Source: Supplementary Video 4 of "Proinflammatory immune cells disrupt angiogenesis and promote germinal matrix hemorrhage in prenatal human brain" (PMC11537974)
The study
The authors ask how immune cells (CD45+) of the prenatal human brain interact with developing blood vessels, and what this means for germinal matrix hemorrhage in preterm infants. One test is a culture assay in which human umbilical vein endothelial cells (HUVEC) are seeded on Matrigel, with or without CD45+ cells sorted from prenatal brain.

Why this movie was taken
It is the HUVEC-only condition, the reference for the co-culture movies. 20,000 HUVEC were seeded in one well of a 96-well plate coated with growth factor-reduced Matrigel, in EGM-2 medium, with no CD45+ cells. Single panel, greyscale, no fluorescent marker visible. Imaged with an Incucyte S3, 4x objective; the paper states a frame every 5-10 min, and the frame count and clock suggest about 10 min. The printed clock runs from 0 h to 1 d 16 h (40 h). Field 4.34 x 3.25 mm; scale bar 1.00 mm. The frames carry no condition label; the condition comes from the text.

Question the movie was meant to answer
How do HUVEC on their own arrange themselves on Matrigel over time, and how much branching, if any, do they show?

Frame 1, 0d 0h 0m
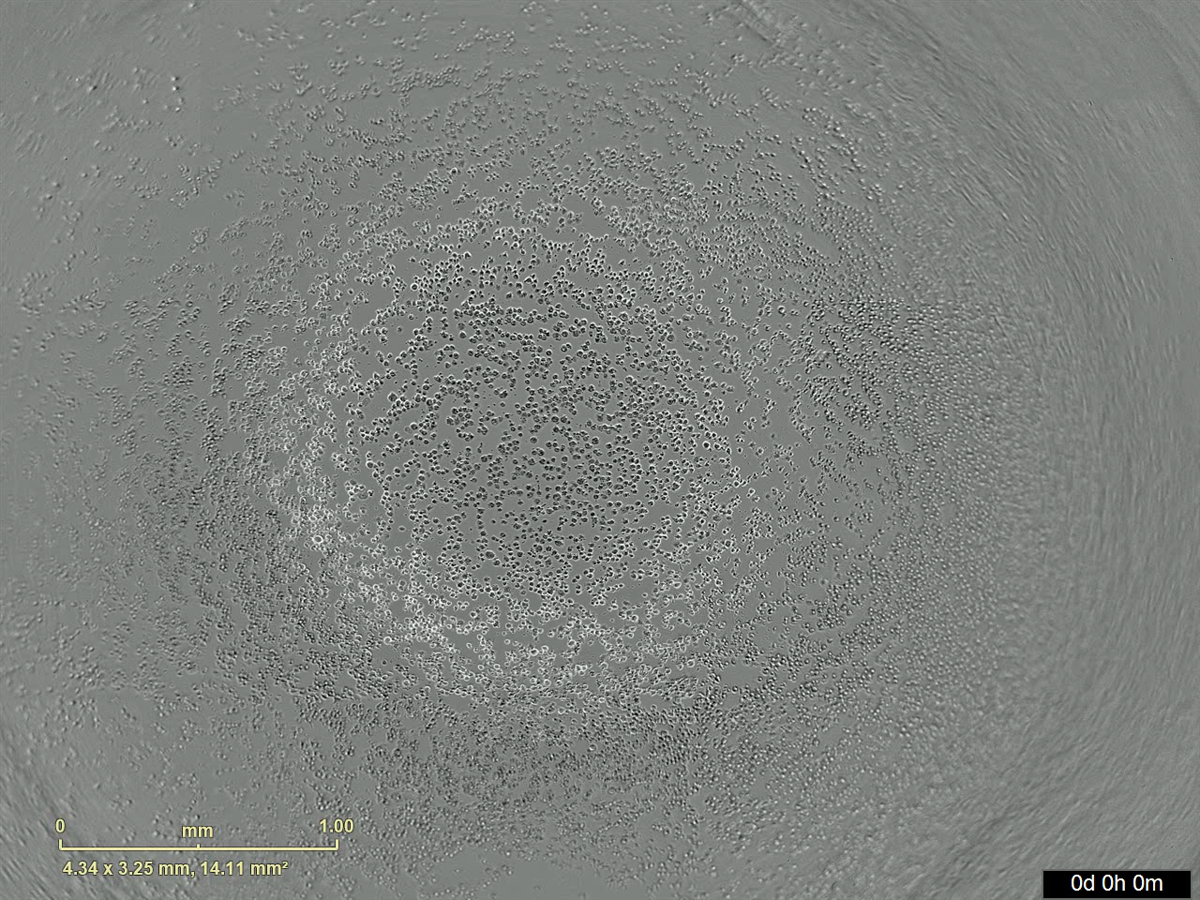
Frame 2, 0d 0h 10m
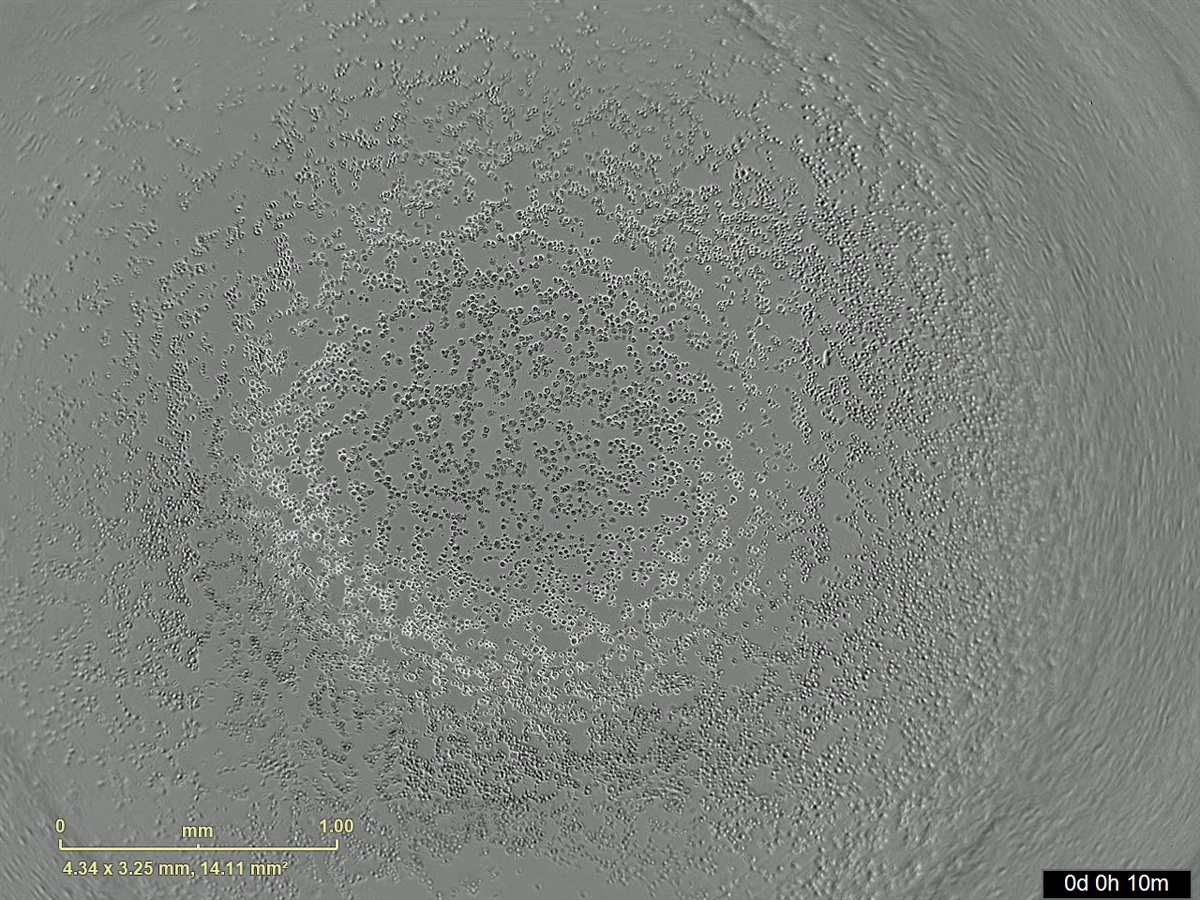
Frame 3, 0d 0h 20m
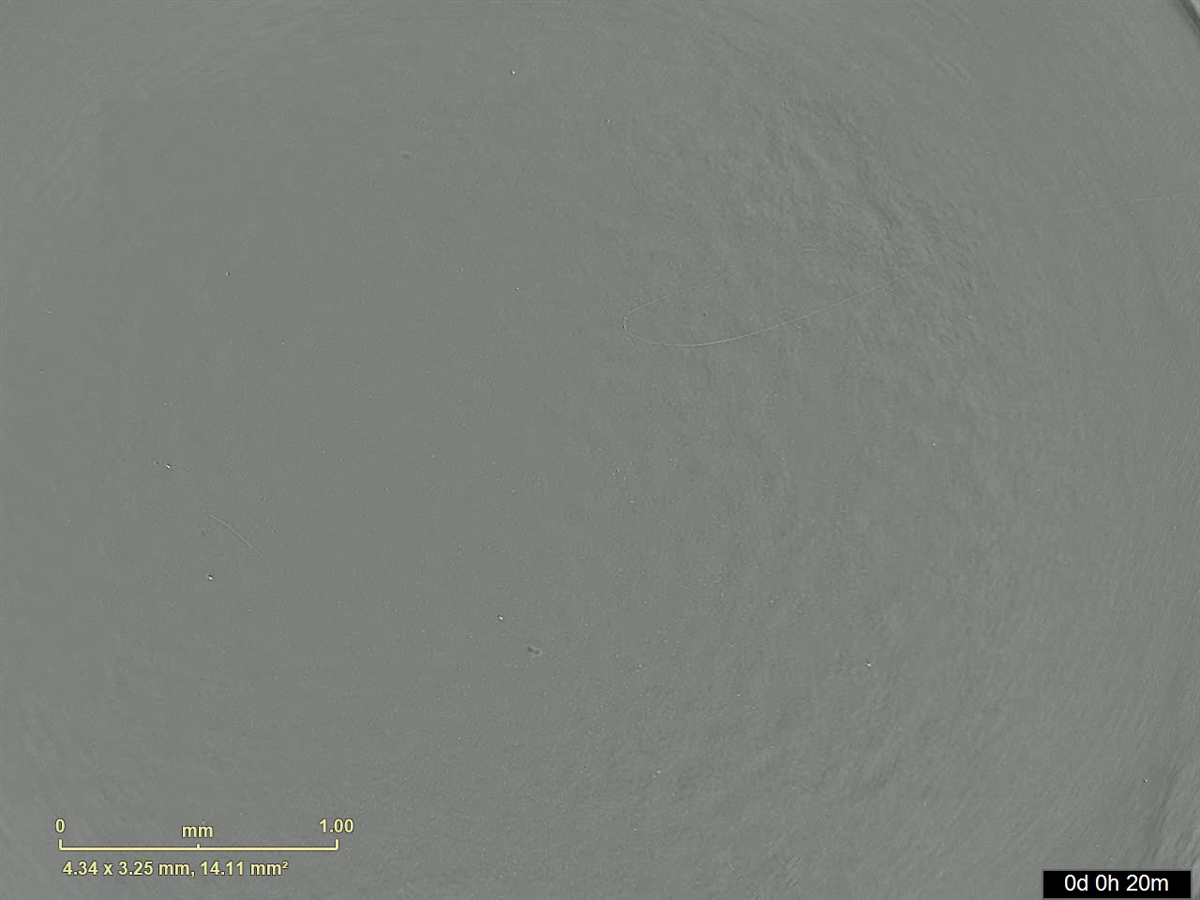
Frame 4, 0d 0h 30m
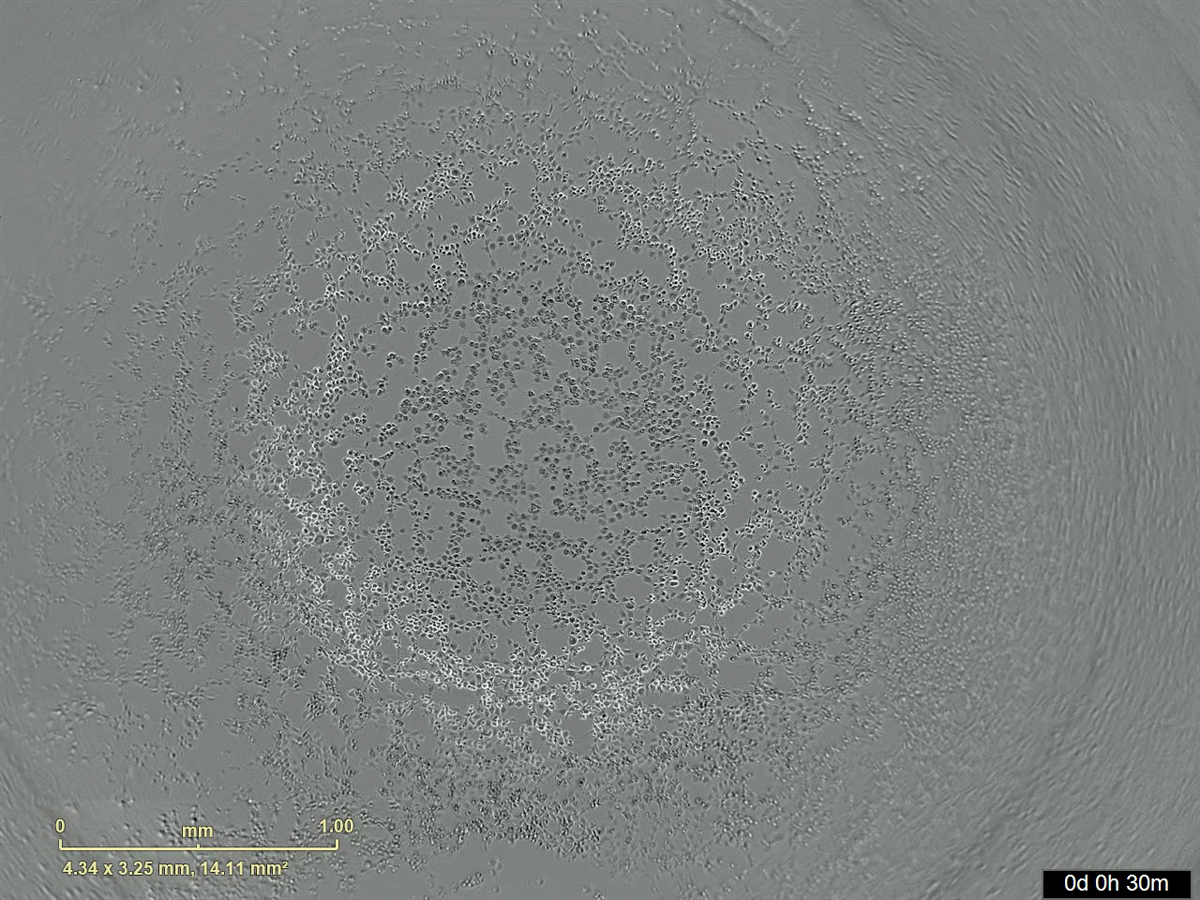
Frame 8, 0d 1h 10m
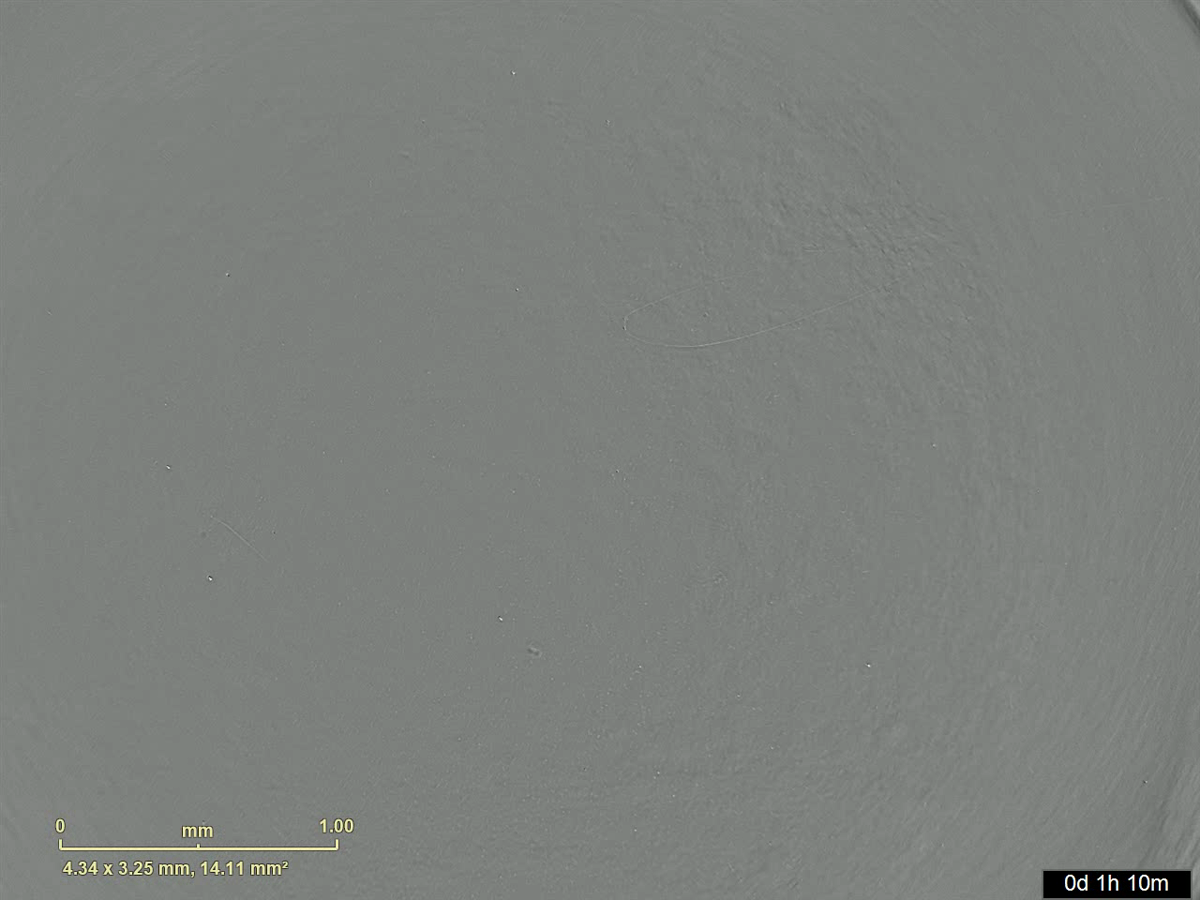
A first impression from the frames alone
A mark outside the cell network creeps toward the well centre for about 11 h, then stops and does not return: possible direct sign of lasting gel displacement. Seen: read by eye on the contact sheets, the mark sits close to the top of the field at 0 h, lies progressively nearer the centre at 2, 4, 5 h 40 min, 7 and 10 h, and stays put from about 11-12 h to 40 h. The total is roughly a quarter of a millimetre, an estimate and not a measurement. The well edge and the plastic specks in the early blank frames show no matching drift. Note 9 called this mark nearly fixed, but only over 70 min; the slow cumulative shift is not explained there. Inference: if the mark lies in the Matrigel, the matrix itself is dragged inward well beyond the dense cells, so coarsening is partly gel transport and not only cells moving over the gel. The mark stops about when the large gaps stop widening (10-12 h), and it does not recoil when cords fail at 15-17 h, which would fit plastic rather than elastic deformation. The later frozen layout could then be stored in the gel.

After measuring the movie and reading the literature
Blood-vessel cells seem to drag their gel inward
A mark near the rim, and loose specks all around the network, slide about 0.1 to 0.25 mm inward in the first half day and keep most of that shift, so the soft gel itself is probably being pulled in, an effect already published for these cells on this gel.

Endothelial cells on Matrigel gather into cords and bands. The question was whether a mark near the rim shows that the gel moves with them. First, what cannot be tested here: there are no beads, no cell-free well and no lysis step, so gel motion, its cause and plasticity are inferences.

The mark is real and it moves. It is a rod or fold about 0.3 mm long. It travels 248 um toward the centre between 2 h 40 and 13 h, then nearly stops. Two cords pull on it, so alone it proves little.

I therefore tracked other small objects. Of 84 separate from the main network, 73 of 75 moved inward in frames 40-80 and 70 of 70 in frames 30-80. In the strictest set, never joined to anything larger when checked, 13 of 13 and 8 of 8 did. All eight sectors converge, which rules out stage drift, though the well wall itself could not be tracked. Neighbours move alike. The mark ran about a third further than a field fitted to the specks, so its cords probably added pull. Videos 5, 6 and 7 show net inward motion, less consistently: 79%, 84% and 91% toward the centroid, but only 67%, 90% and 62% toward the nearest network.

Is the shift lasting? Mostly. All 70 specks followed to 40 h end inward of where they began, with a median 9% returned. The mark's cords are lost at about 13 h, earlier than the reader supposed, and it does not spring back. But 'does not return' is too strong. From 17 to 40 h, 61 of 84 specks did not move inward further and the median shift was 11.6 um outward. Specks under the lower band moved out by up to 56 um at 15.5-18 h and partly returned. Fitted field and mark also disagree late. Bands survive to 40 h, so tension may hold the gel. Whether the layout is 'stored' in it cannot be told.

The source text passages and five figures opened do not address this. The literature does. PMC6327038 tracked beads in Matrigel under the same cells and reports permanent deformation with limited recovery after lysis. PMC6834294 tracked gel features and proposed elastoplastic creep. PMC7612859 finds little plasticity in Matrigel, which speaks against.

So the observation holds, gel transport is likely, the plastic reading is about even, and the phenomenon is known.

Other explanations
1. Debris or fibre pulled over a stationary gel by its cords. For: two cords; the mark outruns the fitted field. Against: 13 of 13 untethered specks move the same way. As sole cause of the mark's motion 10%; as an added pull, likely. Thin threads below resolution cannot be excluded. 
2. Isolated cells crawling inward. For: most specks are cells or clumps. Against: none of the strict set moved outward while the network condensed, shared slowing, bottom specks shift outward and back together; the mark is not a cell. 5%. 
3. Stage, tile or magnification change. Against: convergent motion, small translation term, 250 um size. 1%. 
4. Mark on plastic or lid. Against: it moves with the specks. 1%. 
5. Elastic gel held by persistent tension, as the main reason for non-return. For: bands persist, 56 um reversal, slow outward shift late. Against: the mark does not return when its own cords go. About 40-45%; a mixture is likely. 
6. Passive gel shrinkage. No cell-free well to exclude it; timing follows network condensation. 3%.

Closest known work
Nearest: PMC6327038 (opened at matching passages): human umbilical vein cells on Matrigel with tracked microspheres; matrix is recruited while networks form and deformation is called permanent because recovery after lysis is limited. Same cells, gel and conclusion, with a direct test. 
PMC6834294 (opened): features in Matrigel co-move with cells (panel C, A431 carcinoma cells), thin clusters break and retract; elastoplastic creep proposed. It lists Vernon 1992 on traction reorganising basement membrane matrices (reference only, not opened). 
PMC7612859 (opened at passages): rheology finds Matrigel nearly linear without striking plasticity, which speaks against the plastic reading. 
PMC10721650 (abstract only): tunable gel plasticity and endothelial outgrowth. 
Left as new: only the whole-well scale, with motion in the bare periphery, and the 40 h follow-up with about 9% return. I did not see these in the passages read.

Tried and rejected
Wall texture as a fixed reference failed (r about 0.1; unreliable at coarse scale), and blank frames matched within 3 px only at r 0.09-0.22. Mark tracking before frame 14 rejected for low correlation. The 11 px late outward drift of the mark was not accepted as recoil because fixed templates and matched-focus views disagree, but it is reported. Displacement against distance from the network: no significant trend. The first speck set was separate from the network only at frame 80, so a strict untethered set was added. Two scripts failed or returned nothing and were rerun.

